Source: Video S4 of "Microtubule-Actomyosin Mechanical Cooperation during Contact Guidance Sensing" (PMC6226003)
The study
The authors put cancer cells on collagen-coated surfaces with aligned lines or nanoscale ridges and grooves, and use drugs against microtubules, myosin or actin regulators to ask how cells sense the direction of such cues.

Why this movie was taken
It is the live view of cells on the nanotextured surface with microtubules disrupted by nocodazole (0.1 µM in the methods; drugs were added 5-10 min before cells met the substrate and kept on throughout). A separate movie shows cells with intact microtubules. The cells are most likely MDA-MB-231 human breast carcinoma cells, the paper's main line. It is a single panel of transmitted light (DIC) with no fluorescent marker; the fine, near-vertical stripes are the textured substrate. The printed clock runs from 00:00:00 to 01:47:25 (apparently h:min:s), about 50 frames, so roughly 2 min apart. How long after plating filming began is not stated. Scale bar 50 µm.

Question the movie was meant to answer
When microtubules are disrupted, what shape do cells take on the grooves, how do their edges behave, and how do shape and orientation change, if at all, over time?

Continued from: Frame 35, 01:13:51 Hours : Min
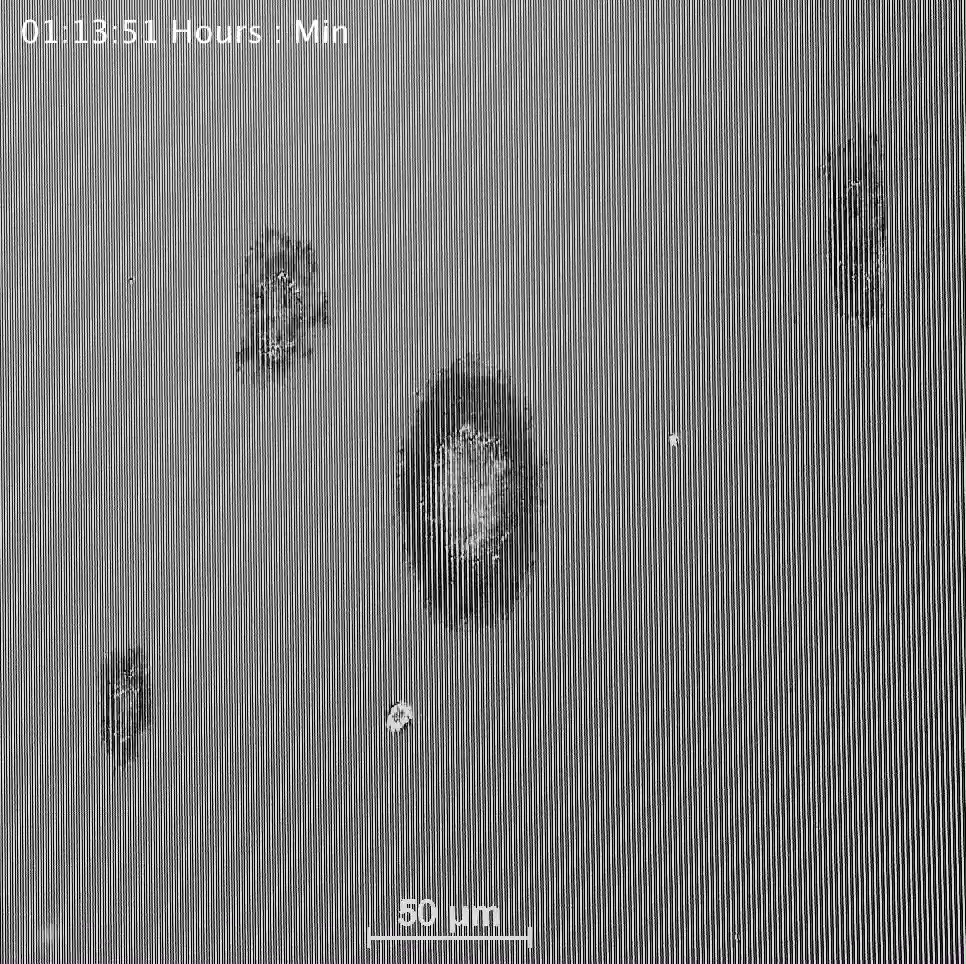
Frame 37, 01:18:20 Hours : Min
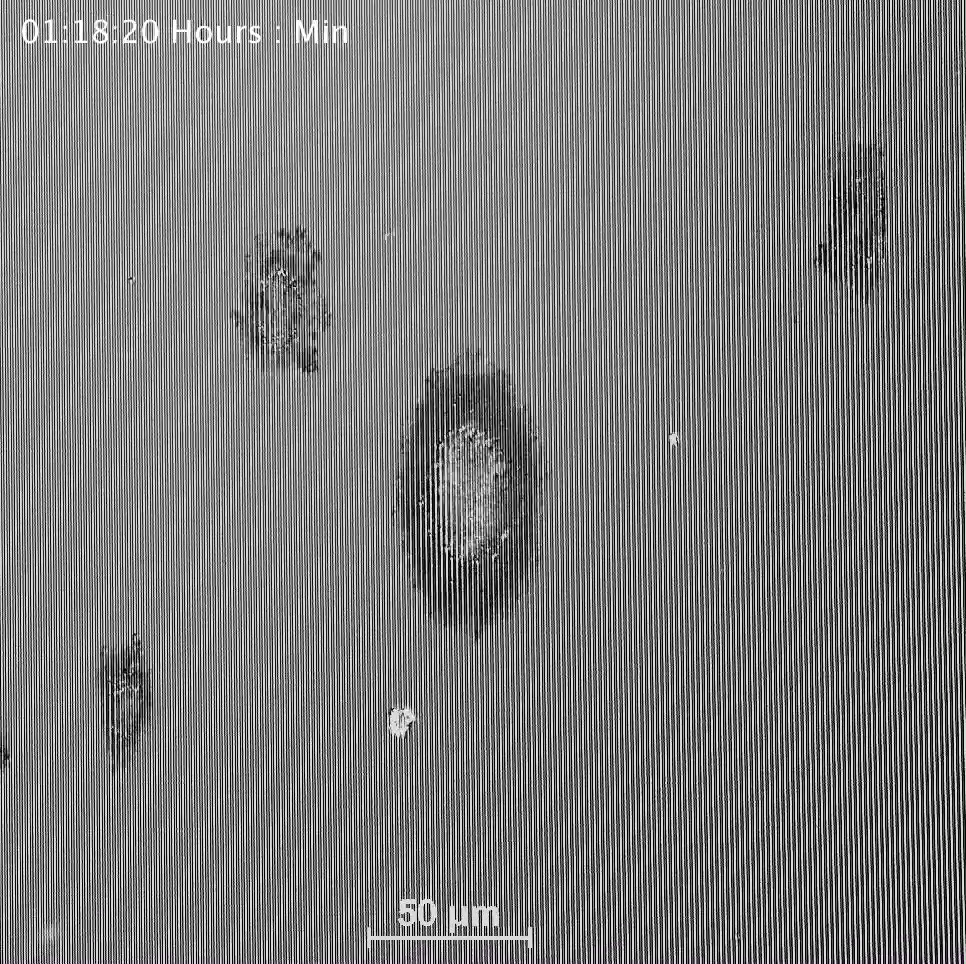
Two cells now lose elongation while staying aligned. The far-right cell shortens from about 60 to 49 µm, mostly after 1:16, as its lower end withdraws about 8 µm and its upper end about 3 µm. Its lower-left flank meanwhile pushes a blunt projection 4-5 µm across the grooves. Withdrawal from both ends fits myosin tension outpulling adhesions throughout the cell rather than a migrating rear, with actin protrusion shifting to the flank.

The cell up and left of the largest keeps its right-flank projection, now about ten minutes old, adds a left-flank point, and trades its lower-left spur for a lower-right one. It is about 45 by 32 µm. The granules below its paler centre move up about 5 µm with the shortened end while those above hardly move, so the retraction squeezes the cell body as well as the rim; that fits an internal pull better than passive loss of the edge. My claim that sideways gains are poorly stabilized needs softening: some persist, and ridge guidance looks like a bias.

The lower-left cell extends an upper-right point about 4 µm along the ridges. The largest gains only short points at its ends, and the fifth cell's edge reappears.

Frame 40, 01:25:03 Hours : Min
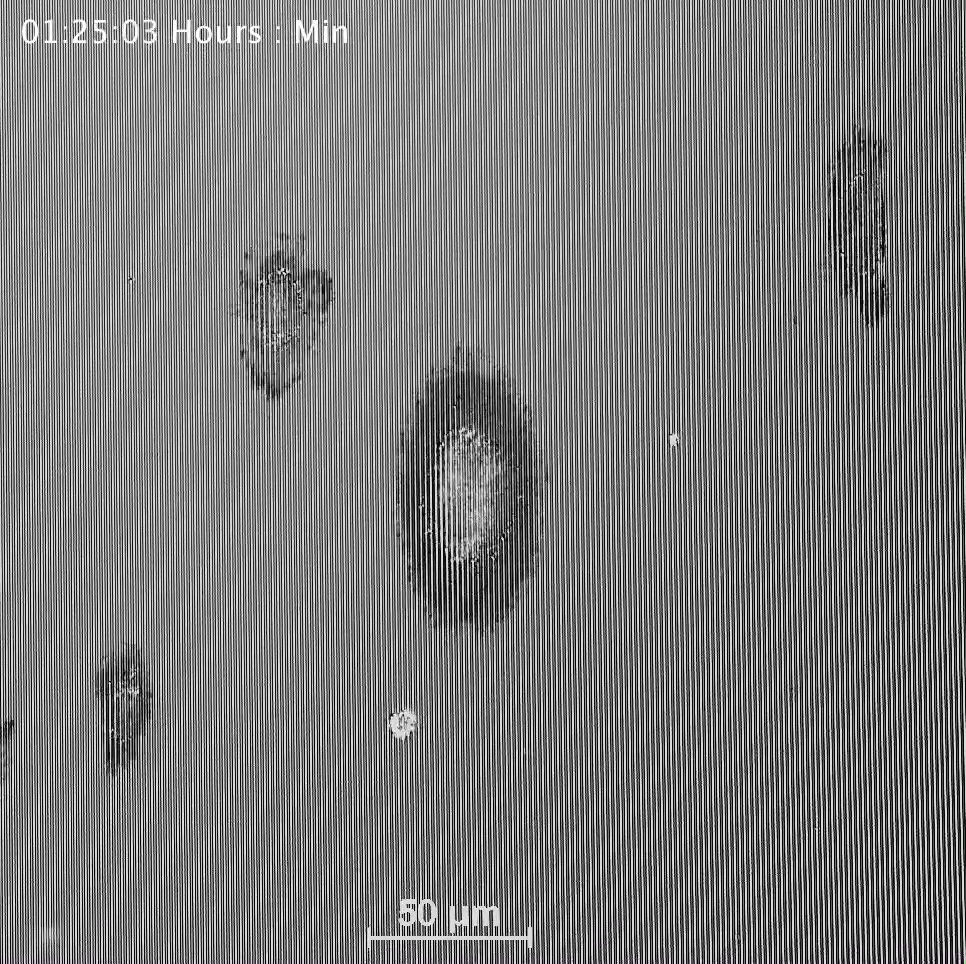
The two cells that had shortened now re-elongate along the grooves, so their contraction was reversible rather than the start of collapse. The far-right cell lengthens from about 49 to 61 µm: its lower end regains roughly 8 µm, mostly by 1:23, and its upper end about 5 µm. Its lower-left flank projection is withdrawn over the same minutes. Actin assembly and new adhesions along the ridges probably rebuild both ends, while tension clears the less stable flank; membrane or actin reallocated from the flank could also contribute.

The cell up and left of the largest extends a tapered lower end by about 8 µm and loses its lower-right spur. Its upper end thins and withdraws slightly. A broad right-flank lobe appears higher up by 1:25, so sideways activity there persists by shifting site rather than as one stable projection.

The lower-left cell loses its upper-right point, and the largest holds its shape. Repeated return to alignment supports ridge guidance as a bias that survives nocodazole.

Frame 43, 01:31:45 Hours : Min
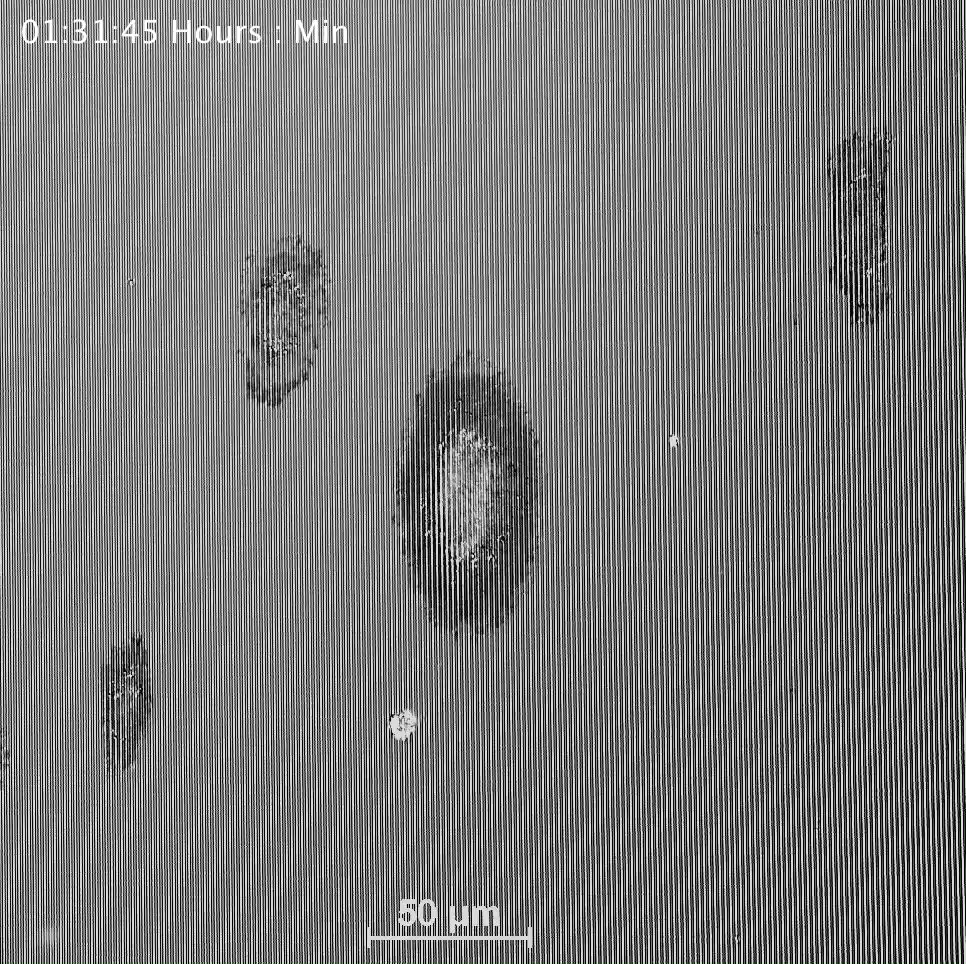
The cells are now evening out their outlines, filling in ends and absorbing side lobes. The cell up and left of the largest shows it best. Its right-flank lobe broadens and rounds by 1:27, then merges into a straighter flank by 1:31. Its lower end pinches into a neck with a curved rim around 1:27-1:29, then fills out, about 1-2 µm further along the ridges than before. With the lobe high on one side and the rim low on the other, its long axis leans roughly 10° from the grooves, so protrusion at opposite corners can tilt a cell a little without turning it away. The neck is probably a patch where tension drew the flank inward between better-anchored regions, and renewed actin protrusion probably filled it. The sideways lobe was thus absorbed rather than simply lost.

The far-right cell stays about 60 µm long, but its tapered lower end broadens and its upper end squares off, giving a nearly rectangular shape with sides parallel to the grooves. Ridge-anchored adhesions could hold such sides straight.

The lower-left cell re-extends its upper-right point about 3 µm, mainly after 1:29, while its lower end blunts. The largest is essentially unchanged. No cell sustains a front.

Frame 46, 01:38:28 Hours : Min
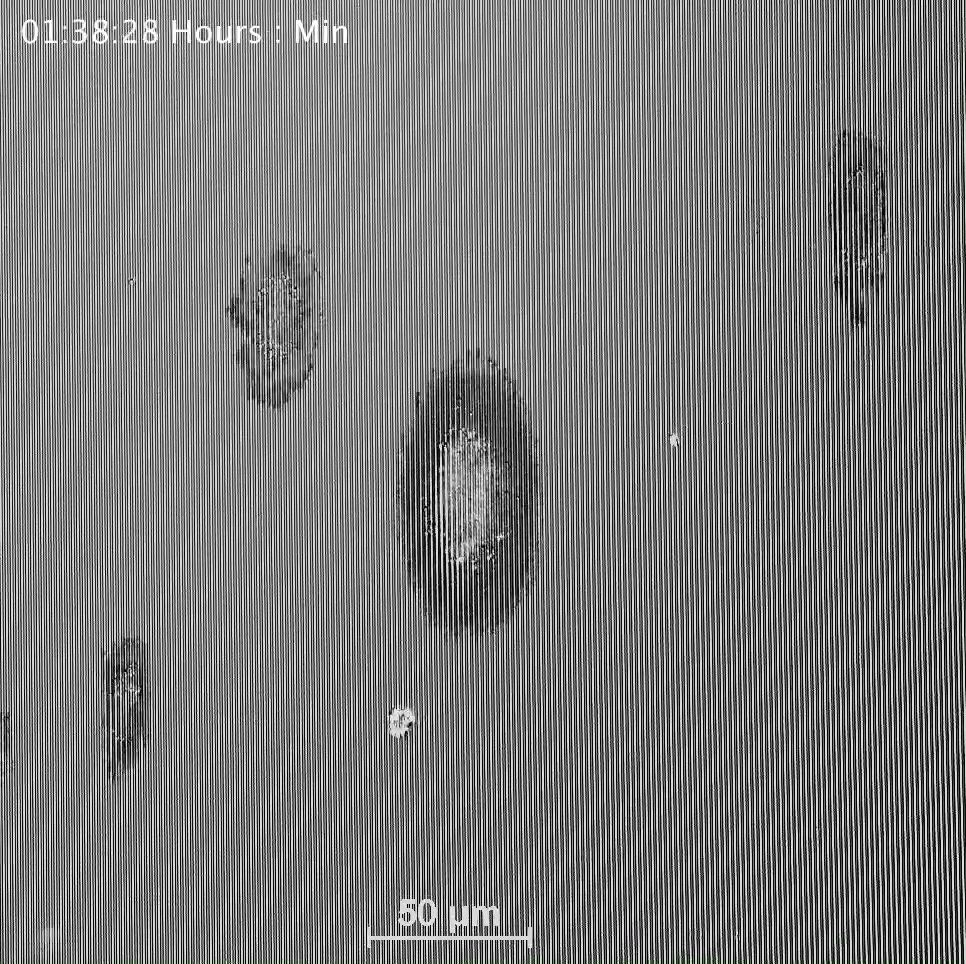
The smoothing of cell outlines was only a phase: edge activity breaks up again, and the cells keep their axis. The cell up and left of the largest pushes a blunt projection about 4-5 µm across the grooves from its left flank, distinct by 1:36 and still present. Its upper end withdraws about 3 µm, mostly in the last two minutes, while its lower end holds. Actin protrusion has probably shifted to the flank as upper adhesions yield to myosin tension; without labels, coupling between the two is a guess.

The far-right cell loses its rectangular shape without losing length, still about 60 µm. Its lower corners pull in, leaving a narrow tip, and its upper-right corner recedes. Adhesions at the tip probably resist tension better than those at the corners.

The lower-left cell fills in its upper-left corner by 1:36, then extends its lower-left tip about 2-3 µm. The largest stays unchanged. Guidance still biases overall shape more tightly than individual edges.

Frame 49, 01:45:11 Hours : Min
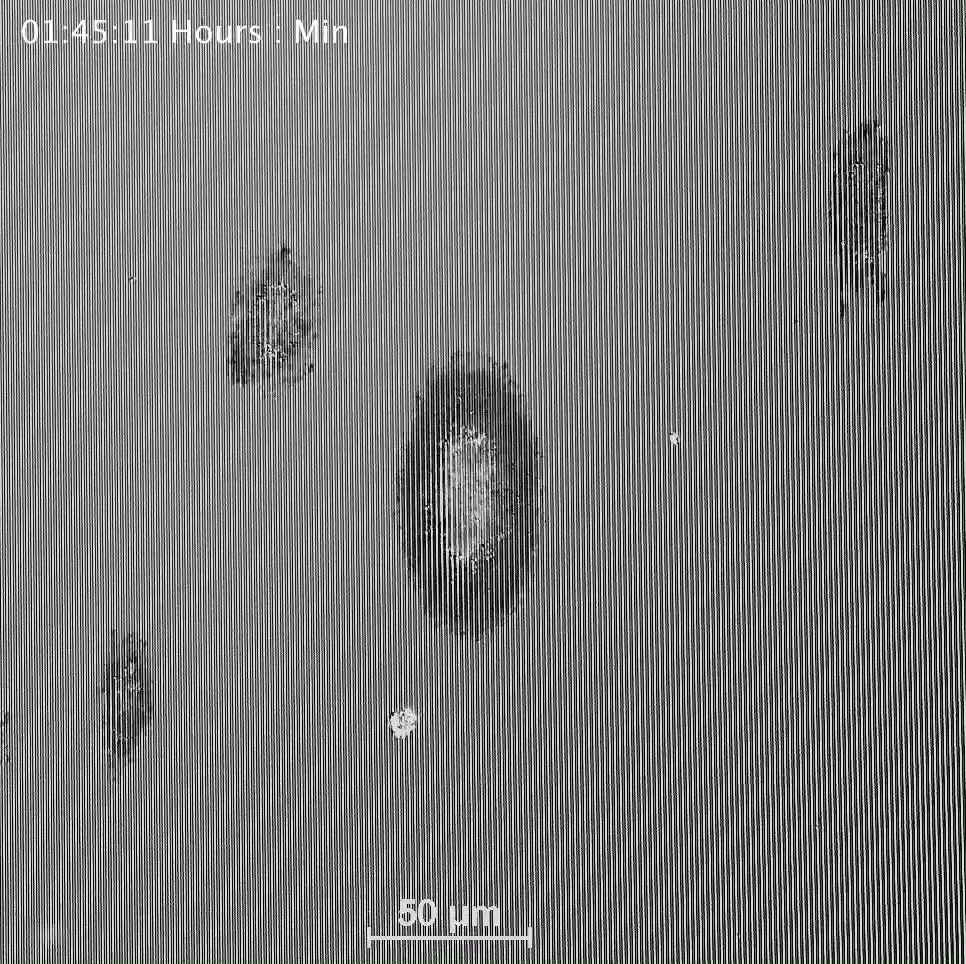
The cell up and left of the largest now loses much of its elongation as its protrusion moves from the old lower end to one flank. Its left-flank projection broadens and spreads downward along the ridges by 1:43, becoming a dense lower-left corner by 1:45. The old central lower end fades first, then withdraws about 6 µm, mostly in the last two minutes, while a dense point forms at the upper end. The cell drops from about 51 to 43 µm in length, the shortest so far, so the new corner does not make up for the end it replaces. Actin assembly and adhesion have probably shifted to the flank as the old end lost its grip. Its long axis now leans roughly 15° from the grooves, since the new corner sits to one side.

The far-right cell gains about 3 µm at its upper right and stays near 60 µm long. Its lower tip gives way to a fork with a thin left spur and a right corner, so my suggestion that tip adhesions outlast corner adhesions does not hold generally.

The lower-left cell extends about 2 µm at its upper end, becoming more spindle-shaped as its lower end thins. The largest is unchanged. Still no stable front forms.

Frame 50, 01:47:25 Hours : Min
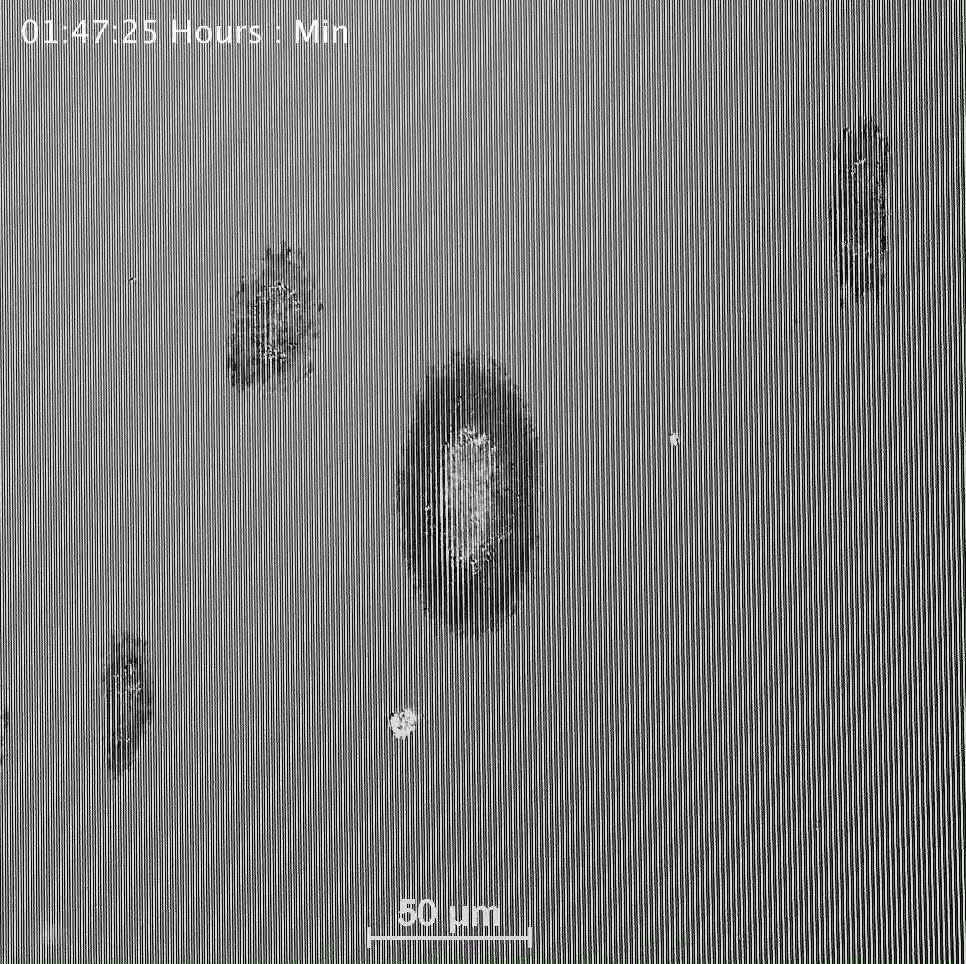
The cells end the movie still refilling their edges, and three of the four keep their axis along the grooves. The far-right cell's lower fork closes into a fuller end as the thin left spur shortens about 3 µm, and its upper-left corner fills in, restoring a near-rectangular outline about 57 µm long. In the cell up and left of the largest, the single upper point becomes a row of short points along neighbouring ridges, while the lower-left corner persists, so its outline leans nearly 20° from the grooves. Actin protrusion has probably spread sideways from existing footholds, each point then following its own ridge. The lower-left cell's lower end becomes denser and blunter, and the largest is unchanged.

Over 107 minutes, these four cells stay elongated roughly along the grooves and within a few micrometres of where they began, while their edges extend and withdraw within minutes and no front lasts. Actin, myosin and adhesions are therefore probably sufficient to maintain alignment under nocodazole, if the drug removed most microtubules. Whether microtubule loss causes the lack of persistent migration needs the untreated cells, and how alignment first arose was not filmed.

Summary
These cells, probably MDA-MB-231, hold a groove-aligned shape while their edges keep turning over. Actin probably drives protrusion, ridge adhesions anchor it and myosin tension withdraws weaker sites. None of these was labelled.

All four cells are aligned from 00:00. The largest lengthens from about 72 to 81 µm by 0:36, 84 by 1:03 and 89 by 1:47 at a nearly constant 45 µm width, and its spread area grows by about a quarter, so it is still spreading, almost only along the grooves. The lower-left cell elongates from about 36 to 45 µm. The far-right cell reaches 60 µm by 0:36, shifts and reverses at 0:58-1:03, shortens to 49 µm at 1:18 and recovers by 1:25; by 1:47 its outline lies about 5 µm further up than at 1:31. The cell up and left of the largest repeatedly probes across the grooves and ends less elongated (length/width about 2.1 to 1.7), leaning nearly 20° from them.

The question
The movie answers this partly. Under nocodazole, cells are ovals, spindles or narrow near-rectangles along the grooves (00:00, 1:31, 1:47). Their serrated edges extend and withdraw within minutes at both ends, and the flanks make sideways protrusions that withdraw, shift or become absorbed (0:25-0:29, 1:14-1:31). No front lasts. Orientation holds in three cells; the fourth tilts briefly at 1:25-1:31 and again at the end. Between 00:00 and 1:47 length/width rises in three cells (about 1.6 to 2.0, 2.0 to 2.8 and 2.5 to 3.0) and falls in one. In the paper's companion movie on a similar texture, probably of cells with intact microtubules, rounder cells become tapered within one to two hours and several trail thin processes tens of micrometres long along the grooves; none forms here. That fits microtubules helping to build long, polarized extensions, but the pairing is inferred and the starting stages differ. Four cells, unfilmed initial spreading and no check of microtubule loss still prevent firm attribution to nocodazole.

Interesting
1. The largest cell elongates slowly at fixed width while its paler centre narrows from roughly 23 to 17 µm and lengthens from about 30 to 41 µm. Ridge-aligned bundles may be reshaping the nuclear region. I am confident of the lengthening, but less so of the centre, because thickness or focus could contribute. Nuclear and actin labels with 3D imaging would test it.

2. The far-right cell's ends repeatedly retract and regrow, with short lengths near 0:18, 0:45, 0:58 and 1:18. The intervals are uneven, and from frame to frame the two ends do not move together, so independent edge cycles fit better than a regular whole-cell contraction, although at 1:18 both ends withdrew at once. In MDA-MB-231 cells, 1 µM nocodazole for 30 min frees GEF-H1, activates RhoA and rounds many cells [PMC7399486]. None rounds here, so contractility is perhaps raised less at the lower dose, or groove adhesions resist it. A RhoA sensor, GEF-H1 knockdown and faster imaging, with untreated controls, would test this.

3. The far-right cell's late outline shift seems to carry interior granules about 3-4 µm upward, unlike its reversed step. Brief whole-cell movement may survive nocodazole. Confidence is low, because the movie ends there. Longer tracking with nuclear and microtubule labels would show whether it persists and whether residual microtubules support it.

